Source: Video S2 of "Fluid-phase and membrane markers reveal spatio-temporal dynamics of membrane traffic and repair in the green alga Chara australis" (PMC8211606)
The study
The authors apply membrane-impermeant fluorescent hydrazide dyes and styryl membrane dyes to living branchlet internodal cells of Chara australis, and use confocal imaging, antibodies and inhibitors to study how external fluid and plasma membrane are internalized and where they go.

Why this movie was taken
It is part of testing how dye exposure time affects labelling. An untreated (no inhibitor) internodal cell was incubated in 2 mM Alexa Fluor 488 hydrazide (green), a fluid-phase marker that passes through the cell wall but does not cross membranes, for 5 h. The view is of the endoplasm, the motile cytoplasm that streams in these cells; the paper says it was observed through chloroplast-free "windows" made by local illumination beforehand. Single panel, single green channel, confocal microscope with 63x water immersion objective. The printed clock runs from 0 to 15.08 s over 30 frames, about 0.52 s apart. Scale bar 10 µm.

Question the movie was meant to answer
After a long incubation, where is the fluid-phase dye found in the endoplasm, in what form and amount, and how does the labelled material behave over time?

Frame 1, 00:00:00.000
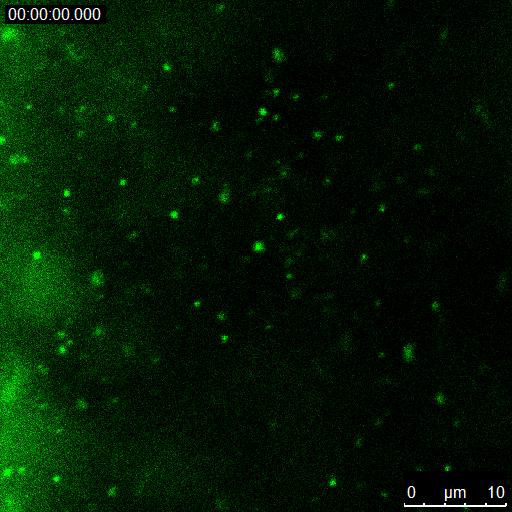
A *Chara* internodal cell is a giant plant-like cell with a wall, a plasma membrane, a cortex of stationary chloroplasts, and beneath it a streaming endoplasm surrounding a large central vacuole. In characean cells generally, myosin on endoplasmic organelles pulls them along actin bundles under the chloroplasts, and this drags the surrounding cytoplasm along at tens of micrometres per second. Alexa 488 hydrazide passes through the wall but should not cross membranes, so dye inside an organelle most simply means that external fluid was enclosed by endocytosis. The experiment asks where that fluid sits after 5 h.

At this point the endoplasm already holds dozens of separate labelled organelles, mostly about 1 µm or less across, with a few larger ones. Their unequal brightness could reflect different dye loads, as expected if endosomes fuse and mature, but also different depths. Between them the cytoplasm is mostly dark, which argues against widespread leakage of dye into the cytosol. The diffuse glow along one side is probably out-of-focus dye in the wall or nearby cortex, though dim cytosolic or vacuolar label cannot be excluded. The dye alone cannot identify these organelles as early endosomes, trans-Golgi network or multivesicular bodies, and one frame cannot show whether they stream.

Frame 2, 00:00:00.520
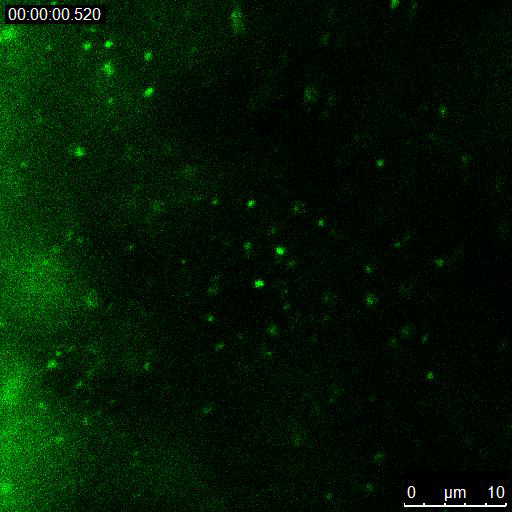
The endoplasm is streaming and carrying labelled organelles along the edge of the glow. Within half a second most of the pattern has changed, but not all of it: a bright body and its neighbour in mid-field have both moved about 3.5 µm the same way, keeping their spacing, and a larger body beside the glow has moved about 2 µm in that direction. That gives roughly 7 µm/s in mid-field and 4 µm/s near the glow. Most other organelles cannot be matched, probably because they flow faster or change depth. Endocytosis, fusion or dye loss could hardly replace so many organelles this quickly, while their number and range of sizes stay roughly similar.

These speeds are slow for *Chara*, where streaming can reach about 70 µm/s (PMC8872768). The illumination that makes a chloroplast-free window is known to retard streaming there, so that endoplasm drifts through passively (PMC12086157); drag from the stationary cortex could also slow it.

The patchy glow has kept its position and shape, which supports a stationary source such as the wall or cortex, though a faint, uniform cytosolic or vacuolar label could still escape notice. The fluid-phase dye therefore remains mainly in discrete, mobile organelles.

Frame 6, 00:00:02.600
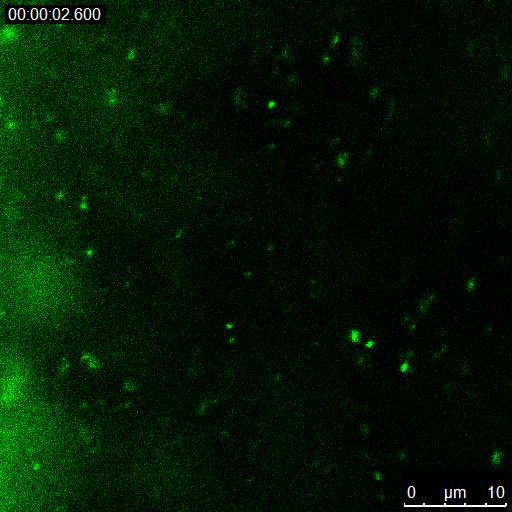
The endoplasm keeps streaming, and its movement is now clear enough to follow in places. A dim organelle near the glow has advanced about 1.2 µm at each half-second step from the start to 2.08 s, a steady 2.3 µm/s, and the bright mid-field body seen before probably moved a further 3 µm the same way. The flow is therefore sustained and directed, not a single jerk, even though most organelles are exchanged at each step.

Away from the glow, several organelles at 1.04 s, and about half of those at 2.08 s, are drawn out along nearly the same axis as the drift, up to almost 4 µm long; by 2.60 s few are. A shared axis that comes and goes fits fast movement during the scan better than a population of tubular endosomes, so flow is probably faster there and varies in time or with depth.

One very bright, round body slightly over 1 µm across appears at 1.04 s and is gone by the next frame, too abruptly for gradual dye loss; it probably flowed out of view or focus. A few bright bodies now lie close together, possibly as clustered or unevenly filled endosomes. Organelle numbers fluctuate without a clear trend, the glow stays fixed, and the dye shows no visible release into the cytosol.

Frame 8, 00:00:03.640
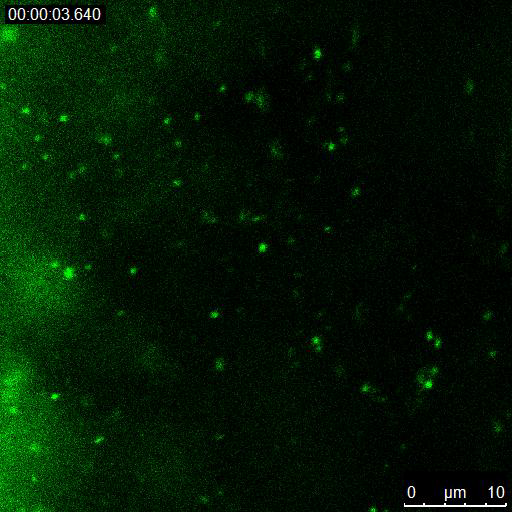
The endoplasm is still streaming, and between 3.12 and 3.64 s some of its organelles can be recognised again. A bright compact body in mid-field has moved about 4 µm and another bright one nearby a similar distance the same way, while one nearer the glow has moved about 3 µm. That is roughly 6 to 8 µm/s along the edge of the glow, in line with the earlier drift, although most organelles still find no partner.

One compact bright patch at the edge of the glow stays in place. It is therefore probably anchored in the cortex or wall, or is a local dye deposit there, rather than an endosome riding the stream.

The passing organelles now include several close pairs and, among the sparser organelles far from the glow, a small group with a dim, partly ring-like outline and a bright spot on its rim. This could be a larger endosome or small vacuole with dye unevenly distributed at its edge, or simply several small endosomes travelling together. Because it is seen in only one frame and moves during the scan, I cannot call it fusion or docking. The cytoplasm between organelles stays mostly dark, so the dye remains enclosed while it is carried along.

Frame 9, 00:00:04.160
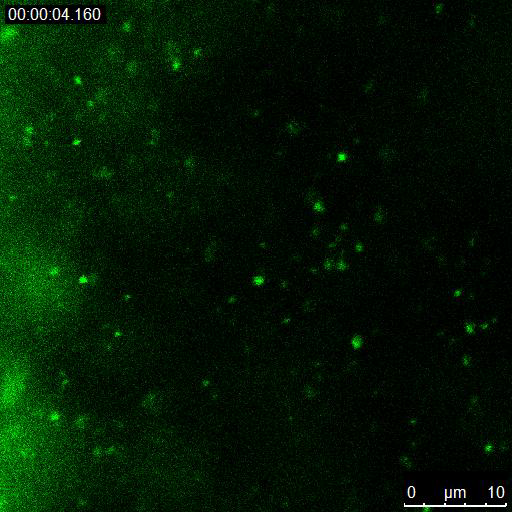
The endoplasm has carried in another set of labelled organelles, and they are not evenly spread through the stream. About ten small bodies now lie within roughly 7 µm of one another near mid-field, where only a couple were present half a second earlier. So many endosomes are unlikely to have formed or filled there in that time. More likely they arrived as a loose group, perhaps held together by a shared actin track or the same parcel of cytoplasm, although one frame cannot show any physical link.

The partly ring-like group seen before has no recognisable counterpart now, so whether it was one larger compartment or several small ones stays open. Dye load still appears to vary: a bright body slightly over 1 µm across accompanies many smaller, dimmer ones, though depth also affects brightness. The glow and its anchored bright patch remain in place, with no sign of dye spreading into the cytosol.

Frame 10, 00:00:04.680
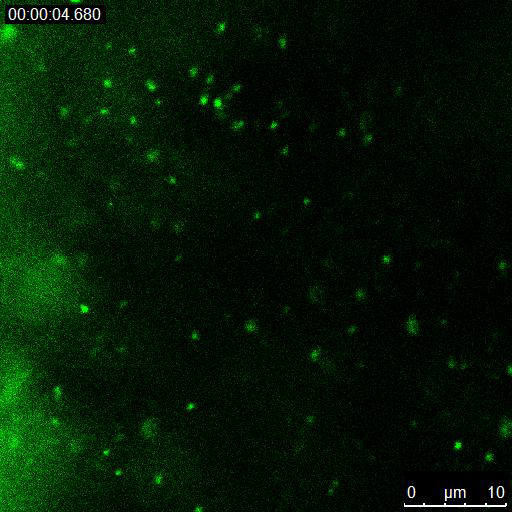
The streaming endoplasm no longer shows the loose group of about ten labelled organelles in mid-field, leaving only scattered bodies there. That supports the idea that the group was passing through rather than forming or filling on the spot. A similarly loose cluster now lies nearer the glow, about 18 µm away. It is unlikely to be the same group, because it lies back against the direction in which the organelles drift, and the brighter members do not match. It is more likely a different, equally crowded parcel of cytoplasm.

The drift itself can be seen in a bright compact body in mid-field, which has moved about 4.7 µm along the edge of the glow, roughly 9 µm/s, and is probably the same one that moved 3 to 4 µm in each of the two steps before.

Among the compact bright bodies, the endoplasm also holds a few broader, dimmer ones, about 1.5–2 µm across. They may be larger endosomes or small vacuoles holding more dilute dye, or smaller organelles lying slightly out of focus. The compact bright patch stays put, as expected of anchored label, and the cytoplasm around the moving organelles remains mostly dark.

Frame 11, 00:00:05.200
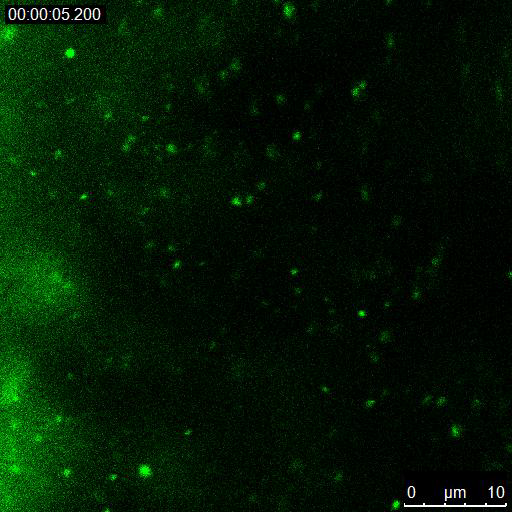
The endoplasm is still streaming, and the loose cluster near the glow has dispersed or moved on; no similar group of about ten is recognisable now. Most organelles have been exchanged, but slower ones remain: a dim organelle several micrometres from the glow has moved 2.3 µm and another beside the glow about 1.5 µm, both in the established direction. The layer next to the glow therefore drifts at only about 3 to 4 µm/s.

Two strongly labelled, compact bodies, each roughly 1 µm across, have appeared on the glow side among many much dimmer ones. They were probably carried in already loaded, since endocytosis is unlikely to fill such compartments in half a second. Heavier loading could reflect fusion or longer dye accumulation, although better focus also contributes.

Several other organelles travel as close pairs, and some of these pairs lean the same way. They could be following a shared actin track or be tethered endosomes, but none of these pairs has been followed between frames, so this is not evidence of fusion. The anchored patch persists, and the cytoplasm between organelles still shows no clear dye release.

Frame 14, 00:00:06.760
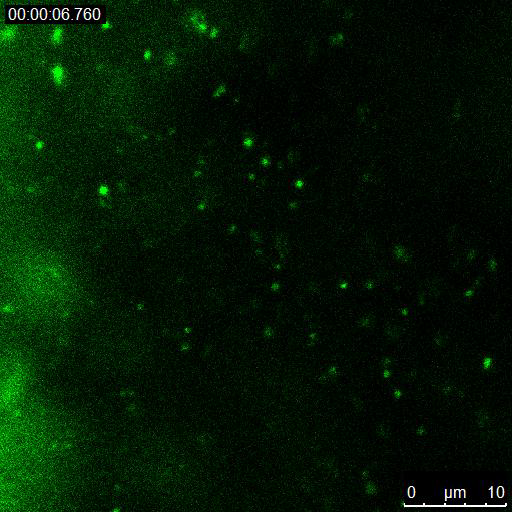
The endoplasm is still streaming, and one dim organelle shows how steadily. From 4.68 to 6.76 s it has advanced about 2 µm at every half-second step along the edge of the glow, a constant 4 µm/s over four steps with little change in most of its signal. Such an even pace fits an organelle carried by a smooth slow flow, or pulled without pausing along one actin track. Most organelles farther away have been exchanged in the same time, so the flow shows no sign of stalling.

The stream now carries a broad body about 2 µm across, with a brighter, uneven rim around a dimmer centre and a compact labelled body beside it. A similarly broad, faintly hollow body passed half a second earlier, at 6.24 s. This recurrence makes a chance grouping less likely, though small endosomes travelling together remain possible. Fluid-phase dye should fill a simple vacuole, so a dim centre could mean undyed internal content, dye held near the membrane, or small endosomes gathered around an unlabelled organelle.

Near the glow, two bright bodies are elongated the same way, which fits distortion of moving organelles during scanning as well as true tubular shape. A small bright spot at one end of the glow has stayed put throughout, probably another cortical or wall deposit. Dye still shows no visible spread into the cytosol.

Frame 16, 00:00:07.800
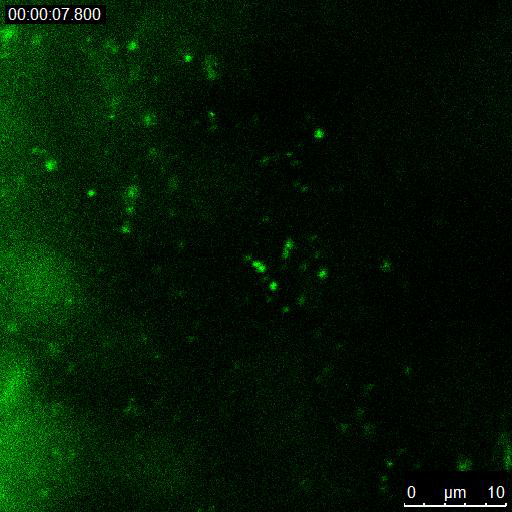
The endoplasm keeps streaming, and most labelled organelles are exchanged at both half-second steps, though a dim one beside the glow appears to advance about 2 µm per step as others there have done. A loose group of about a dozen bodies lies near mid-field at 7.28 s, and a tighter one of about ten lies about 6–8 µm away at 7.80 s. The second lies downstream along the drift, so it could be the first carried on at roughly 12–15 µm/s and rearranged, but the arrangements do not match and two successive groups remain possible. Groups keep turning up in this region, so the focal plane may simply cut well-populated endoplasm here, which weakens the idea of organelles physically held together.

Two elongated bodies in the tighter group point in clearly different directions. Uniform flow distorted by scanning should stretch neighbours similarly, so some of these are probably close pairs or tubular endosomes. Nearer the glow, three organelles line up within a few micrometres, possibly along one actin track. Another broad, dim body with an uneven rim passes, so such compartments or clusters recur. The dye still stays mainly in discrete organelles.

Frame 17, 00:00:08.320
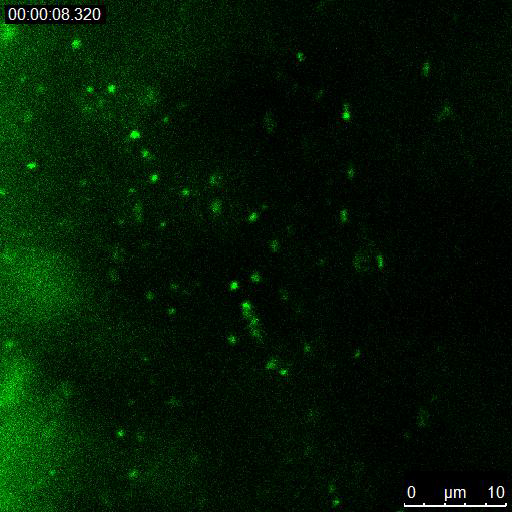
The endoplasm is still streaming. The tight group of about ten labelled organelles has not kept its arrangement, and none of its members can be securely matched across the half second, although another loose cluster lies about 5 µm farther along the drift. Within it, several organelles now form an almost continuous chain about 3–4 µm long, uneven in brightness. They may be endosomes queued along one actin track or parts of a tubular compartment, but movement during scanning could also blur neighbours together, so this is not evidence of fusion.

Farther from the glow, several organelles are elongated in nearly the same direction, while many nearer it look rounder. That fits motion distortion, perhaps from faster local flow, better than a shared tubular form. Among them is a dim, ring-like body nearly 2 µm across with a compact body beside it, the combination seen at 6.76 s. Its return favours a real class of compartment, though chance proximity remains possible.

The patch at the glow's edge and the small bright spot at one end of the glow both remain anchored, as expected of wall or cortex.

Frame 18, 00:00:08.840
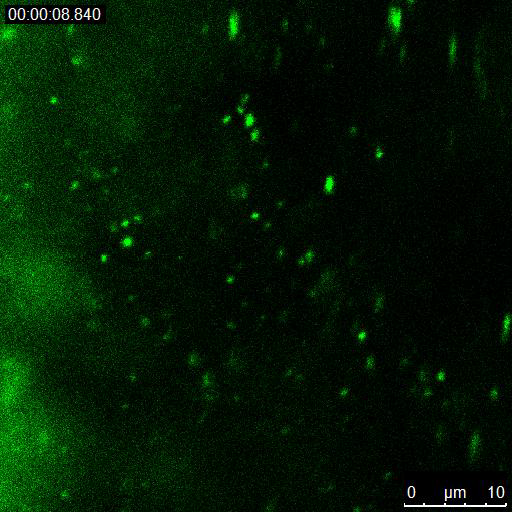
The endoplasm is still streaming, and it probably flows faster away from the glow. On that side several labelled organelles are now strongly elongated in nearly the same direction, some about 3 µm long but only 1 µm wide, while those nearer the glow stay compact. Separate tubular endosomes would have little reason to share both an orientation and a region, so this strengthens the motion-distortion reading. Characean streaming can reach such stretching speeds, and slower movement beside the stationary cortex would fit, though some true tubules could be hidden among the stretched images.

The 3 µm chain has no recognisable counterpart, as expected of organelles passing through. Five bodies now form another loose file and a small group lies near the glow, so organelles keep arriving clustered, perhaps along shared actin tracks. Broad, dim bodies also recur. The anchored patch remains, and the dye stays mainly enclosed.

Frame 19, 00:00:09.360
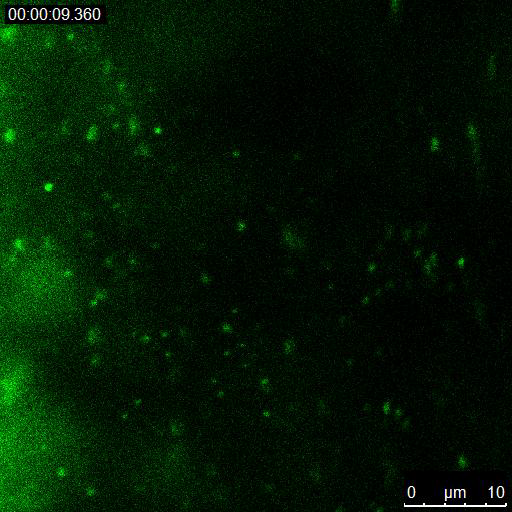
The streaming endoplasm now brings through a stretch carrying fewer strongly labelled organelles. The loose file of five and the brightest large bodies have gone, a region of upper mid-field about 15 µm across is almost free of labelled organelles, and most of those elsewhere look dimmer. Bleaching or dye loss is unlikely within half a second, especially as the fixed glow and its anchored patch look much as before. An organelle-poor parcel, or one flowing at a different depth, fits better.

Clusters still arrive: about ten dim bodies lie on the side away from the glow, and another broad, dim body about 2 µm across passes mid-field.

On that far side, one organelle has a brighter head and a faint tail, together about 5 µm long, while a neighbour less than 4 µm away is only slightly elongated. Local flow should stretch both similarly, so motion distortion alone fits less well than I suggested; a true tubule, a file of small endosomes or differing depths remain possible.

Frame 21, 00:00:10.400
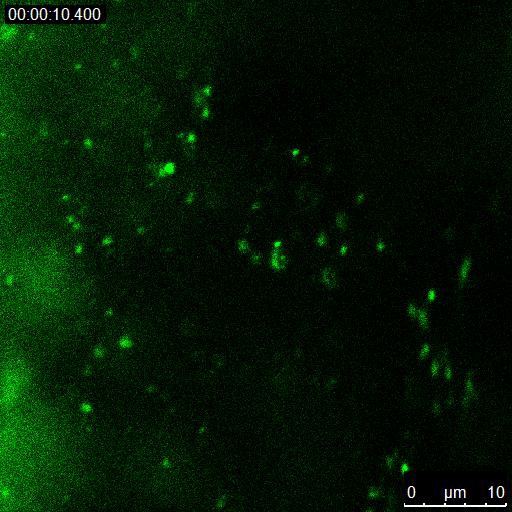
The streaming endoplasm has moved past its organelle-poor stretch. Brighter labelled bodies return at 9.88 s and a largely different set follows at 10.40 s, so the earlier dimming was local and transient, as expected of patchy contents rather than bleaching or dye loss.

The stream now carries two hollow-looking bodies about 5 µm apart near mid-field, both roughly 1.5–2 µm across. The brighter one has an uneven rim and a compact labelled body touching it. Seeing two together strengthens the case for a real class of compartment, perhaps a large endosome with undyed contents or small endosomes around an unlabelled organelle. The contact alone does not show docking or fusion.

Nearer the glow, a very bright body about 1.2 µm across has dimmer material beside it, either a cluster or an unevenly filled compartment. Far from the glow, about ten organelles are mostly stretched along roughly one axis but with differing tilts, so motion distortion probably contributes without explaining every shape. The glow's anchored patch persists.

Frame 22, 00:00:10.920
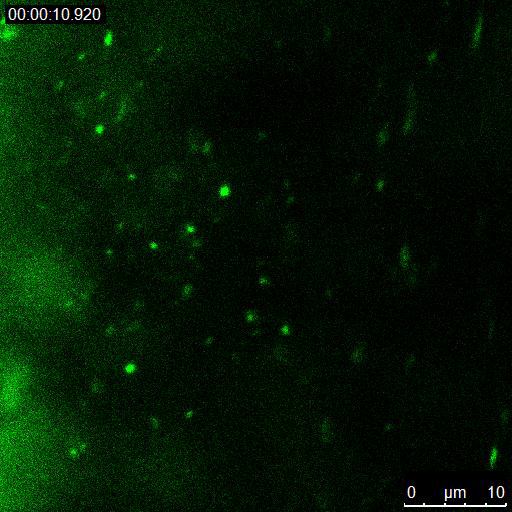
The endoplasm is still streaming, and most of its mobile organelles have again been exchanged, while one beside the glow has advanced just under 2 µm in the established direction. The far-side group of about ten has given way to a few well-separated bodies, and the two hollow bodies have no secure counterparts. A compact, strongly labelled body about 1.1 µm across lies roughly 6 µm from where the brightest one was. A match would imply only about 11 µm/s, largely across the axis along which far-side bodies are stretched and nearer organelles drift, and the dimmer companion material is missing, so it is probably a different organelle.

Far from the glow, most of the clearer bodies share nearly one long axis, while most nearer it stay compact, supporting faster flow there. Yet a faint streak about 5 µm long lies within 3 µm of a much shorter body, so tubules or files of small endosomes may also contribute.

A broad, dim body with a compact neighbour recurs at mid-depth between the two sides, but could be chance proximity. The anchored patch persists, and the cytosol shows no new diffuse label.

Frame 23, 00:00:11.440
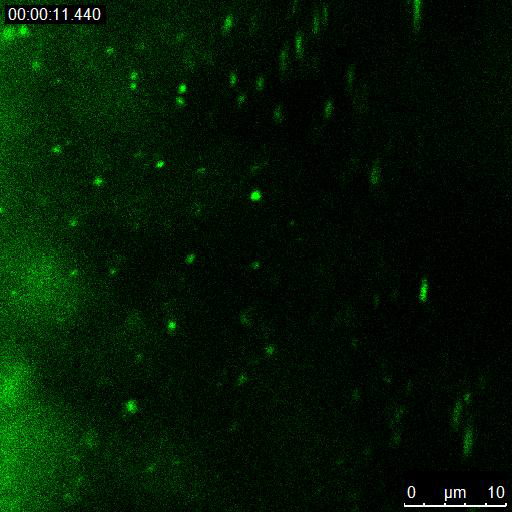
The endoplasm is still streaming, and its flow now looks graded. About a dozen labelled organelles have arrived as a loose band leading away from the glow, and along it they change from nearly round to elongated bodies about 2–2.5 µm long, with closely shared tilt. Farther out, some reach about 3 µm. A smooth trend among neighbours fits motion distortion rising with local speed better than separate tubules, and slower flow near the cortex would probably produce it. Neighbours agree better here than around the 5 µm streaks seen earlier, which remain unexplained.

Two bright bodies each lie 3–4 µm from similar ones half a second ago, but these pairings would require nearly perpendicular directions, so at least one is probably a false match.

Nearer the glow, two close pairs, each about 1 µm apart, point along nearly the same axis as the stretched organelles, perhaps following actin tracks. The anchored patch persists and the dye stays mainly enclosed.

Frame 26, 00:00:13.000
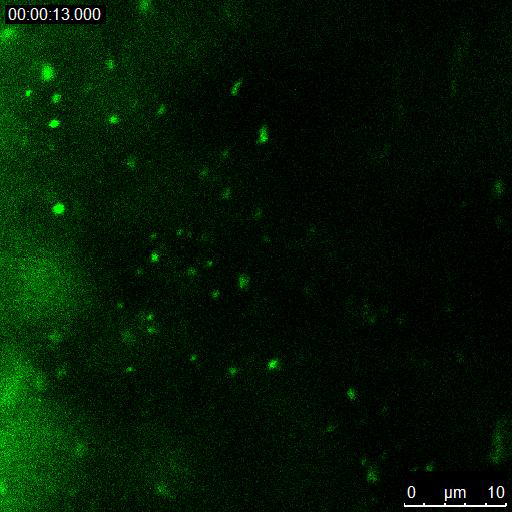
The endoplasm is still streaming: most labelled organelles were exchanged at each step over about 1.5 s, and the graded band of stretched bodies has passed. Three of the brightest organelles, each roughly 1 µm across, now lie near the glow. One of them is probably a bright body from 12.48 s, carried about 4 µm along the drift, or 8 µm/s, since its brightness and size are almost unchanged. A second candidate lies about as far the opposite way, but is dimmer by about a third and would have had to move against the flow.

The longest streaks, some 4–5 µm, remain far from the glow, supporting faster movement there. However, compact bodies also reach well into that side, so distance alone does not set shape; depth or true organelle form probably matters too.

About ten mostly dim bodies are loosely grouped nearer the glow, while the far side carries few bright ones. The stream's contents therefore remain patchy. The anchored patch persists, and dye shows no visible spread into the cytosol.

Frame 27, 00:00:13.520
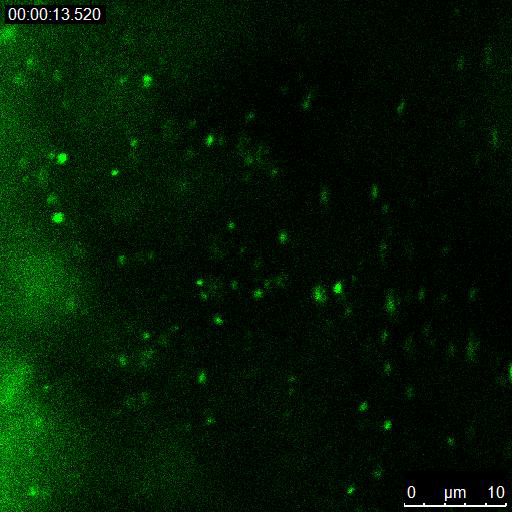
The endoplasm is still streaming, and a well-stocked stretch has now reached the side away from the glow. About twenty labelled organelles occupy that half, where only a few faint ones lay half a second earlier, far too fast for new uptake. Many share nearly one long axis and reach 2–3 µm, but several equally distant bodies remain compact. Flow speed must therefore vary along that side, or depth and true shape also matter.

Near the glow, one bright body about 1 µm across lies only 0.9 µm from a similar one before. This is probably one slow or briefly detained organelle, moving about 2 µm/s, because its brightness is similar and others beside the glow have drifted at 2 to 4 µm/s. Two bright bodies farther upstream could instead both have travelled 8–9 µm, at about 16–18 µm/s, which is also along the drift, so slowing is likelier but unproven.

At mid-field, a broad, dimmer body again accompanies a compact bright one, but their centres are almost 2 µm apart, giving no evidence of docking. The anchored patch persists.

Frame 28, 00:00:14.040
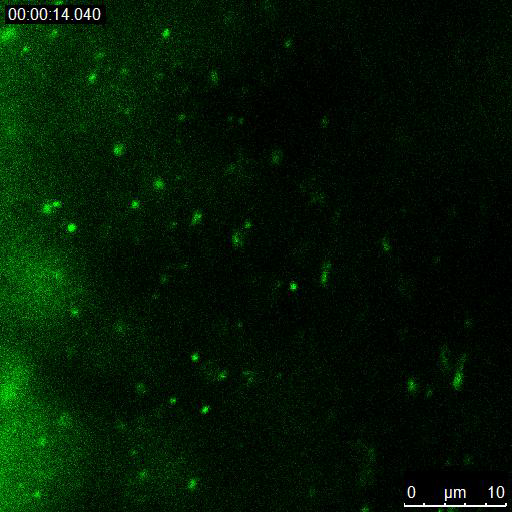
The endoplasm is still streaming, and the well-stocked stretch has already left the side away from the glow. Only about ten clear labelled organelles remain where there were about twenty, so that load came and went within about a second, as expected of patchy contents carried by flow rather than uptake or dye loss.

Two streaked bodies there, less than 2 µm apart, lean in clearly different directions; the brighter is about 3.5 µm long. Local flow should distort both similarly, so at least one is probably a tubule or short file of endosomes, or was moving differently.

Near the glow, a compact bright body lies about 1.7 µm from the possible slow one. That would continue its slow movement, at roughly 3 µm/s, but another bright body travelling almost 7 µm could equally have arrived there at 13 µm/s. Slowing therefore remains unproven. Beside it, two organelles sit about 1 µm apart, too briefly seen to call docking. The anchored patch persists, and the cytosol shows no new diffuse label.

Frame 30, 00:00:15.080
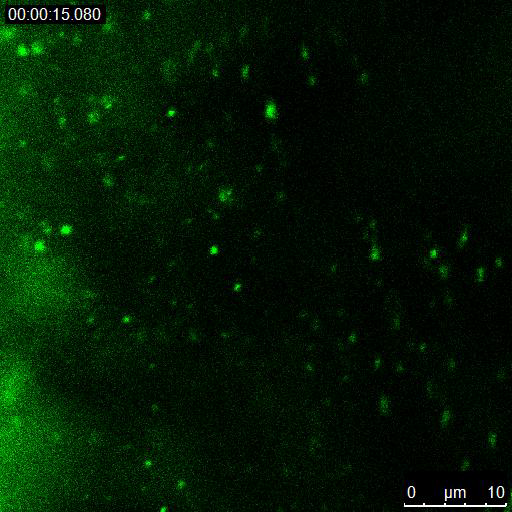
Most of the endoplasm is still streaming, but one labelled organelle beside the glow now seems to be held back. A compact bright body about 0.9 µm across shifts only about 0.3 µm at each half-second step, roughly 0.6 µm/s, while bodies around most of the field are exchanged. A different organelle arriving almost exactly there twice is less likely, so slowing is now well supported. Slow drift alone explains this less well, because other organelles near the glow have mostly advanced 1–3 µm per step along its edge, whereas this one edges mainly sideways toward the glow. The organelle may be tethered near the cortex, have detached from the actin bundles, or lie in a still pocket beside them; the dye cannot distinguish these. Small bodies close by change arrangement, so docking is not shown.

Away from the glow, another well-stocked stretch has arrived, with some bodies again elongated along one axis. A broad, unevenly hollow body also recurs mid-field.

After 5 h, the fluid-phase dye thus remains mainly in numerous, unequally loaded organelles, mostly carried by streaming, without visible spread into the cytosol over these 15 s.

